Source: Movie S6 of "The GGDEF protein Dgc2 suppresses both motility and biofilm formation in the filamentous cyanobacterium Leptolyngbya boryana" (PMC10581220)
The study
The authors compare a laboratory strain of this cyanobacterium with mutants in dgc2, a gene encoding a GGDEF-domain protein, and film single filaments and whole colonies on solid medium.

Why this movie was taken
It follows individual dense clusters within colonies on BG-11 agar. The strain is not named in the caption; from the text it is most likely the dgc2 deletion strain. The authors call compact round clusters "disks" and wandering elongated ones "comets". Images are time-lapse, low magnification (1.25x objective), greyscale, with no fluorescent marker mentioned; shading reflects cell density. There are three panels, A, B and C, each a separate field with a disk near the centre. A clock in minutes is printed in each panel, starting at 000; the last frame shows only panel C, at 500 min, with A and B blank. The interval between frames is not stated for this movie. Scale bars 0.5 mm.

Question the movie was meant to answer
How does each disk behave over time, in which direction, if any, does it turn, and does it keep its form?

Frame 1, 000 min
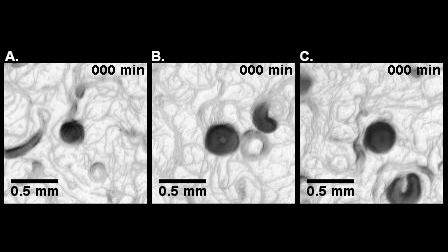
Leptolyngbya boryana grows as unbranched chains of photosynthetic cells, and its filaments can glide over agar along their long axis. How they generate thrust is not settled here; in the related filamentous Phormidium lacuna, type IV pilus genes are needed for gliding [PMC8794177], and secreted polysaccharide is implicated in other species. Gliding filaments that touch can align, stick and follow one another's slime, so a bundle that bends back on itself could keep circulating as a disk, while one that stays open at the front could travel as a comet. Such rotating and wandering clusters are known in Pseudanabaena [PMC8365994]. GGDEF proteins typically make cyclic di-GMP, which in many bacteria favours matrix and attachment over movement; losing Dgc2, if this is the mutant, may shift that balance. The movie tests whether disks turn, which way, and how long they hold together.

At the start, filaments have already sorted into a sparse network of curving bundles and a few dense clusters. The three central disks are compact and sharply bounded, about 0.26 mm (A), 0.38 mm (B) and 0.35 mm (C) across, so they hold many closely packed filaments. B has a small paler centre and C a darker rim, consistent with filaments coiled around a middle. Nearby, a pale ring, a comma-shaped cluster and a cleft, hooked mass show that other arrangements coexist. One frame cannot reveal rotation.

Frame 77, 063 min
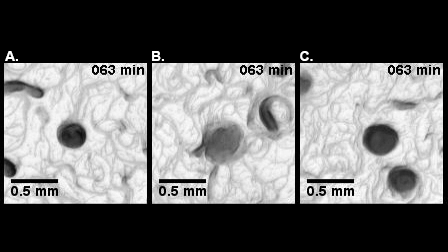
All three central disks are turning, so a disk is a closed traffic of gliding filaments, not a resting aggregate. Dense and pale patches inside A's disk circle counterclockwise at about 10–11° per minute, nearly two laps by 63 min. C's disk turns the same way at 4–5° per minute, and B's turns clockwise, slowing from about 4 to 3° per minute. The small, fast A and the larger, slower disks may owe part of this difference to size, since near each rim the filaments move at roughly 10–20 µm/min. In each disk inner and outer parts sweep similar angles, so linear speed rises outward, as in Pseudanabaena disks, where both directions also occur [PMC8365994].

Clusters also exchange filaments. A's disk winds in the small bundle above it by about 20 min, down its left side and so with its own rotation, and grows to about 0.29 mm. B's disk sheds streamers and a loose outer layer, then becomes broader, paler and ragged; probably cohesion is weakening at its edge. The comma-shaped comet near B completes roughly one clockwise lap of its own loop, about 15–20 µm/min. In C, the hooked mass curls inward, its cleft closing by about 43 min, which supports the idea that a bundle bending back onto itself becomes a closed circulation. C's disk stays dense while a small bundle skirts it and leaves, so contact does not guarantee capture.

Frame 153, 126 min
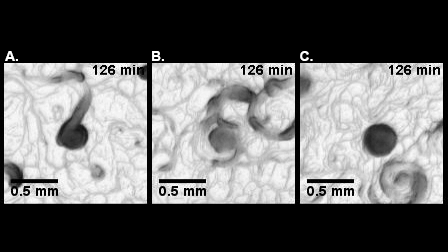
Closed circulation can be entered or left while it runs: filaments join a turning disk in A and peel away from one in B. In A, a comet advances at about 15–17 µm/min, turns toward the central disk and touches it at about 113 min. By 126 min its front runs down the disk's left side, the direction in which the disk itself turns, so newcomers feed into the existing counterclockwise traffic. That traffic slows from about 11° to below 9° per minute as the comet enters, probably because the arriving mass must be steered into the orbit. A second bundle follows much the same route, probably along a slime trail or pre-aligned filaments.

B's disk does the opposite. While it turns clockwise at 2–3° per minute, its loosened outer filaments gather into a broad new comet that leaves up the left side and over the top, also clockwise, reaching the neighbouring loop by 126 min and leaving a smaller, rounded core whose turning is dying away. The disk has made about one lap since the start. The neighbouring loop's comet makes roughly another clockwise lap.

C's central disk stays dense and keeps turning counterclockwise at about 3.5–4° per minute, reaching about one and a half laps. Its neighbour that had curled shut pales and opens into a broad spiral ring; probably adhesion and curvature no longer contained its gliding filaments.

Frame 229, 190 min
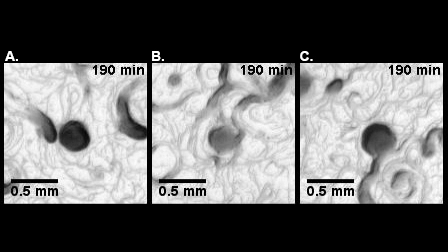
A disk's fate depends on how passing bundles engage it, and shedding can end rotation altogether. In A, the entering comet is fully wound in by about 146 min and the disk rounds up at about 0.34 mm. Its counterclockwise turning, slowed to about 6–7° per minute during the merger, recovers to about 9° by 170 min, so the newcomers join the circulation without reversing it. The thinner second bundle follows the same path and touches the disk by 158 min, but by 180 min it has backed away along its route; probably its filaments reversed gliding before adhering. A third comet, moving at about 16 µm/min, nearly reaches the disk by 190 min.

In B, the escaped comet merges with the neighbouring one and leaves the field, ending that loop's circulation. Another bundle travels clockwise around the pale core and away over the top. The core, left with about half of the disk's earlier total darkness, shows no net turning after about 140 min: it keeps its form as a cluster but not its motion.

C's disk still turns counterclockwise, slowing from about 4 to 2.5° per minute. It meets filaments bordering the loosening spiral by about 170 min, and a strand thickens at its lower edge. Dense patches within the strand shift toward the disk, and the disk loses no total darkness, so filaments are probably beginning to feed in; the paler lower side would then be newly joined, looser filaments.

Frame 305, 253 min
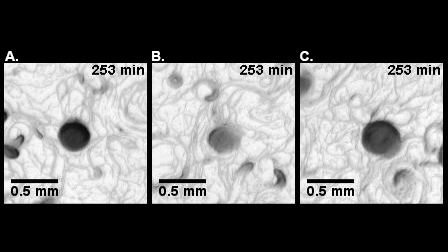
The strand below C's disk is a supply line: its free end shortens toward the disk from 200 min, leaving a stub by 233 min and a small bulge by 243 min. By 253 min the disk has broadened from about 0.36 to 0.41 mm and gained about a quarter in total darkness, as expected if it has taken in filaments. The bulge shifts from the disk's lower left toward its lower right as it is absorbed, carried by the disk's counterclockwise rotation. That rotation has slowed to about 2° per minute, and to about 1° or less near the centre, so the layers no longer turn as one; probably the new mass loads the rim, though slowing had begun before the strand arrived.

A's disk turns counterclockwise at 7–8° per minute and does not capture the third comet. The comet slides along its lower-left edge at about 15 µm/min, separates by 233 min and leaves below, while the disk stays dense and round. It moves the same way as the neighbouring rim, so matching direction is not enough for capture. Probably its filaments adhered to one another, and followed their own heading, more strongly than they adhered to the disk.

B's core persists without net turning, still pale with a diffuse right margin, and a small bundle at its upper edge draws away by about 250 min. Above it, a small comma-shaped bundle runs about one and a half clockwise laps of a new loop, some 22 min each, so local circulations can re-form.

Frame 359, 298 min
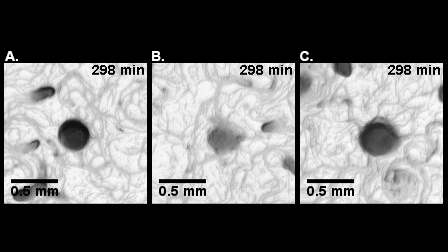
C's disk keeps turning counterclockwise, but slowly: its outer and middle parts sweep about 1.5–2° per minute, easing further by 290 min, and its centre about 1°. The loose filaments left from its supply strand ride this flow from the lower right, past the right side, to become a cap over the top by about 298 min. A small bundle at the top also shifts toward the upper left, then detaches by 290 min. The disk stays compact, while the neighbouring spiral breaks into sparse fragments and a new comet enters above.

A's disk keeps its size, density and counterclockwise rotation of 7–8° per minute without new capture, completing about seven laps since the start. Its stable turning shows that a disk can absorb a comet and then hold both form and direction for hours. The large comet curves past below left, and another advances above at about 12 µm/min. A thin bundle slides past the disk, then retraces its path, supporting reversible gliding.

B's core grows more ragged and still shows no net turning, consistent with weak cohesion and no organised traffic. In the loop above, the comet makes only about another half clockwise turn before escaping upward. A new comet now approaches the core from the right.

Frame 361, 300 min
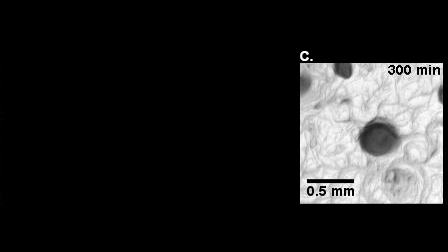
C's disk keeps its compact form while filaments rearrange along its upper rim, as expected for a brief two-minute interval. The loose cap is still attached at 300 min, its upper-left margin now a more distinct strand, and a small tuft projects from the left edge. These are probably rim filaments gliding and bunching; at the disk's slow counterclockwise pace, only a few degrees of turning would be expected, too little to judge from this step. The thin strand on the right still connects the disk to the surrounding network. The comet above advances about 20 µm toward the disk, a pace in line with earlier gliding, and has not made contact.

Panels A and B are now blank because their recordings have ended, not because their disks dispersed. When last seen, A's disk was dense, round and still turning counterclockwise after capturing filaments, whereas B's, which first turned clockwise, survived only as a pale, ragged core without net turning. Thus clusters can last about five hours with very different cohesion, and one can persist after its rotation has stopped.

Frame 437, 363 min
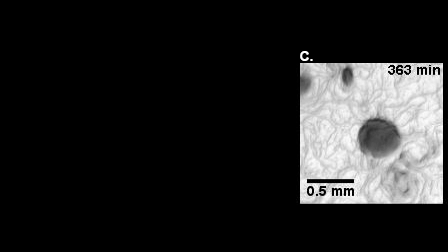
C's disk reverses its rotation. It turns counterclockwise at about 1–1.5° per minute until about 335 min, halts, and by 350–360 min turns clockwise at 2–3° per minute. The rim seems to reverse first, by about 340 min, with deeper layers close behind and the centre slower and less distinct. Thus most of the visible traffic changes direction within 10–20 min, probably because many filaments reverse their gliding together or are dragged round by neighbours that have. This is unusual for a tight cluster: in Pseudanabaena, reversals were rarely seen inside dense clusters [PMC8365994]. The disk draws its loose cap into the rim by about 320 min, and by 363 min it is rounder, with a paler lower-right margin and visible curved layers. Its area has grown by about a tenth; whether it is gaining filaments or its packing is loosening remains unclear.

The comet above turns back at nearly the same time without reaching the disk. Its front moves toward the disk at about 9 µm/min until 320 min, then slows and stalls roughly 0.3 mm short by 331–343 min. Filaments stream backward from it and one side curls into a hook; the mass then pinches in two by 353 min. One part leaves above, and the smaller remnant follows. Probably some filaments reversed or looped back and recruited their neighbours through adhesion. Whether a shared cue, such as light, turned both clusters cannot be told.

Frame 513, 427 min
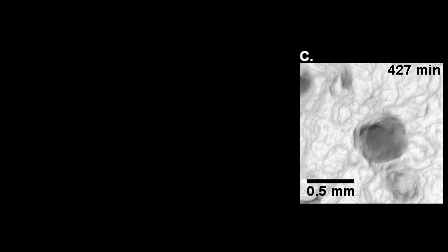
C's disk is loosening while it turns clockwise: its filaments spread over more agar and separate into layers instead of remaining tightly wound. From 363 to 427 min it widens from about 0.46 to 0.54 mm and pales, most clearly after 395 min, with no comet merging into it. Its total darkness changes little while its area rises by about a quarter, which favours looser packing over a large gain of filaments, although small exchanges through its connecting strands remain possible. Its outer and middle parts sweep about 2.5–3° per minute until roughly 390 min, then slow to about 1–2°, so about half a turn has been undone since the reversal. Turning near the centre is fainter. By 407–417 min a thin outer layer separates along the upper left, and by 427 min the outline is angular, with a dense fold inside. Probably filaments that reversed at different moments no longer lie parallel and press outward faster than adhesion and curvature can hold them in.

The remnant comet leaves above by 383 min. A smaller, paler bundle gathers on nearly the same route by 417–427 min, perhaps returning filaments or newcomers following slime. The fragmented neighbour re-forms a loose ring, so filaments can resume curved arrangements after dispersal.

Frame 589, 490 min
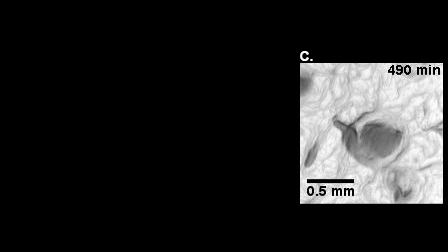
C's disk is delaminating: its outer filaments glide away clockwise from a core that holds together but stops turning. A strand lifted from the upper left by 437 min slides clockwise over the top at about 11–15 µm/min, opening a gap around the disk. This continues the rim's direction since the disk reversed, while the deeper layers slow to no detectable turning by about 450–465 min. Probably the outer layer, still propelled along its own length, shears off a core whose filaments no longer push the same way.

A small comet from below reaches the left margin between 458 and 470 min. The dark junction where it meets the disk then moves up that side, also clockwise, at about 11 µm/min. By 490 min a cleft separates a crescent from the smaller core (about 0.43 by 0.35 mm), and a prong projects outward at the upper left. Probably the newcomer drew loosely held rim filaments along with it, though peeling had begun before contact.

The bundle from above passes at about 15 µm/min without touching.

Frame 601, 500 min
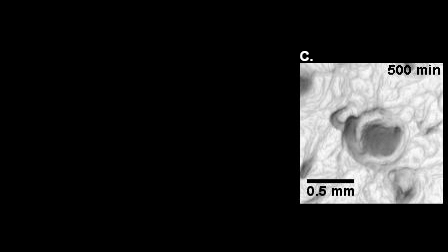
C's disk ends the movie as a compact, non-turning core inside a nearly separate, moving ring, so its layers have come apart although its outer filaments are still gliding. The crescent's dense upper end climbs the left side at about 10 µm/min, again clockwise, and becomes a blunt head. The gap behind it widens and extends beneath the core, while the strand above becomes a broader, paler arc. The outward prong lengthens, then bends back over itself into a clockwise hook; probably its leading filaments are turning while adhesion keeps the bundle together, a possible start to a new loop.

The core stays about 0.43 mm wide, and its dark upper-right mark hardly shifts, so the clockwise flow now belongs to the outer layer alone, unlike earlier, when much of the disk turned with its rim. The passing comet leaves at about 13 µm/min.

Across the movie, A's disk turned counterclockwise throughout and kept its form. B's turned clockwise, frayed, and stopped as a pale core. C's turned counterclockwise for more than five hours, reversed at about 340 min, then loosened and delaminated.

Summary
Leptolyngbya boryana filaments glide while adhering side by side, so a cluster's form reflects the balance between cohesion, curvature and propulsion. Bundles that close on themselves become turning disks, and open ones travel as comets at about 10–20 µm/min. At 0 min all three central disks are compact.

A's disk turns counterclockwise throughout. It absorbs a small bundle by about 20 min and winds in a comet by about 146 min, growing from 0.26 to 0.34 mm. A third comet slides past without capture by 233 min, and the disk is still dense, round and turning at 298 min.

B's disk turns clockwise, sheds streamers by 63 min and a broad comet by 126 min, and stops turning by about 140 min as a pale core with about half its earlier total darkness.

C's disk turns counterclockwise and slows as it draws in a supply strand by 253 min. It reverses to clockwise at about 340 min, then widens and pales, reaching about 0.54 mm at 427 min, before its outer filaments peel away. By 500 min a moving crescent and arc surround a smaller core that no longer turns.

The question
The movie answers this for turning and for form. Dense and pale patches circle inside the disks, so their interiors move, not only passing rim filaments. A turns counterclockwise at about 10–11° per minute, dips to 6–7° as the comet enters, and settles at 7–8°: about seven laps in 298 min. It keeps its form.

B turns clockwise at about 4, then 2–3° per minute, roughly one lap by 126 min. After shedding its outer filaments it shows no net turning, persisting as a ragged core.

C turns counterclockwise at 4–5° per minute, slowing to about 1.5°, for roughly two and a half laps. It halts near 340 min and turns clockwise at 2–3°, undoing about half a lap by 427 min. It then delaminates: the core stops while the outer layer keeps moving clockwise. C's centre is harder to read than its middle and rim after about 200 min.

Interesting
First, C's disk reverses. I am confident of the reversal from the middle to the rim, but not of its cause. In Pseudanabaena, reversals inside dense clusters were rare [PMC8365994]. A nearby comet turned back at nearly the same time, so a shared cue such as light is possible, though one coincidence proves nothing. Sparse fluorescent labelling of filaments, with controlled illumination, would test whether filaments reverse together or one by one.

Second, contact has different outcomes. A's captured comet entered in the disk's own direction, but the third comet passed the same side, also with the rotation, and was not held; a thin bundle touched and withdrew by 180 min. Matching direction is therefore not sufficient. Approach angle or surface adhesion may matter, and few encounters leave this open. Scoring many, with matrix staining, would test it.

Third, loss of form and loss of rotation go together in B and C. B stops after its outer layer leaves; C loosens only after it has reversed, with little change in total darkness, and before a comet reaches its margin at 458–470 min. Coherent turning may help hold a disk together, or weakening adhesion may cause both; the order in C favours the first, but it is one case. Tracking rotation, filament number and matrix stain in wild type, dgc2 mutant and complemented strains would test this and any link to cyclic di-GMP.

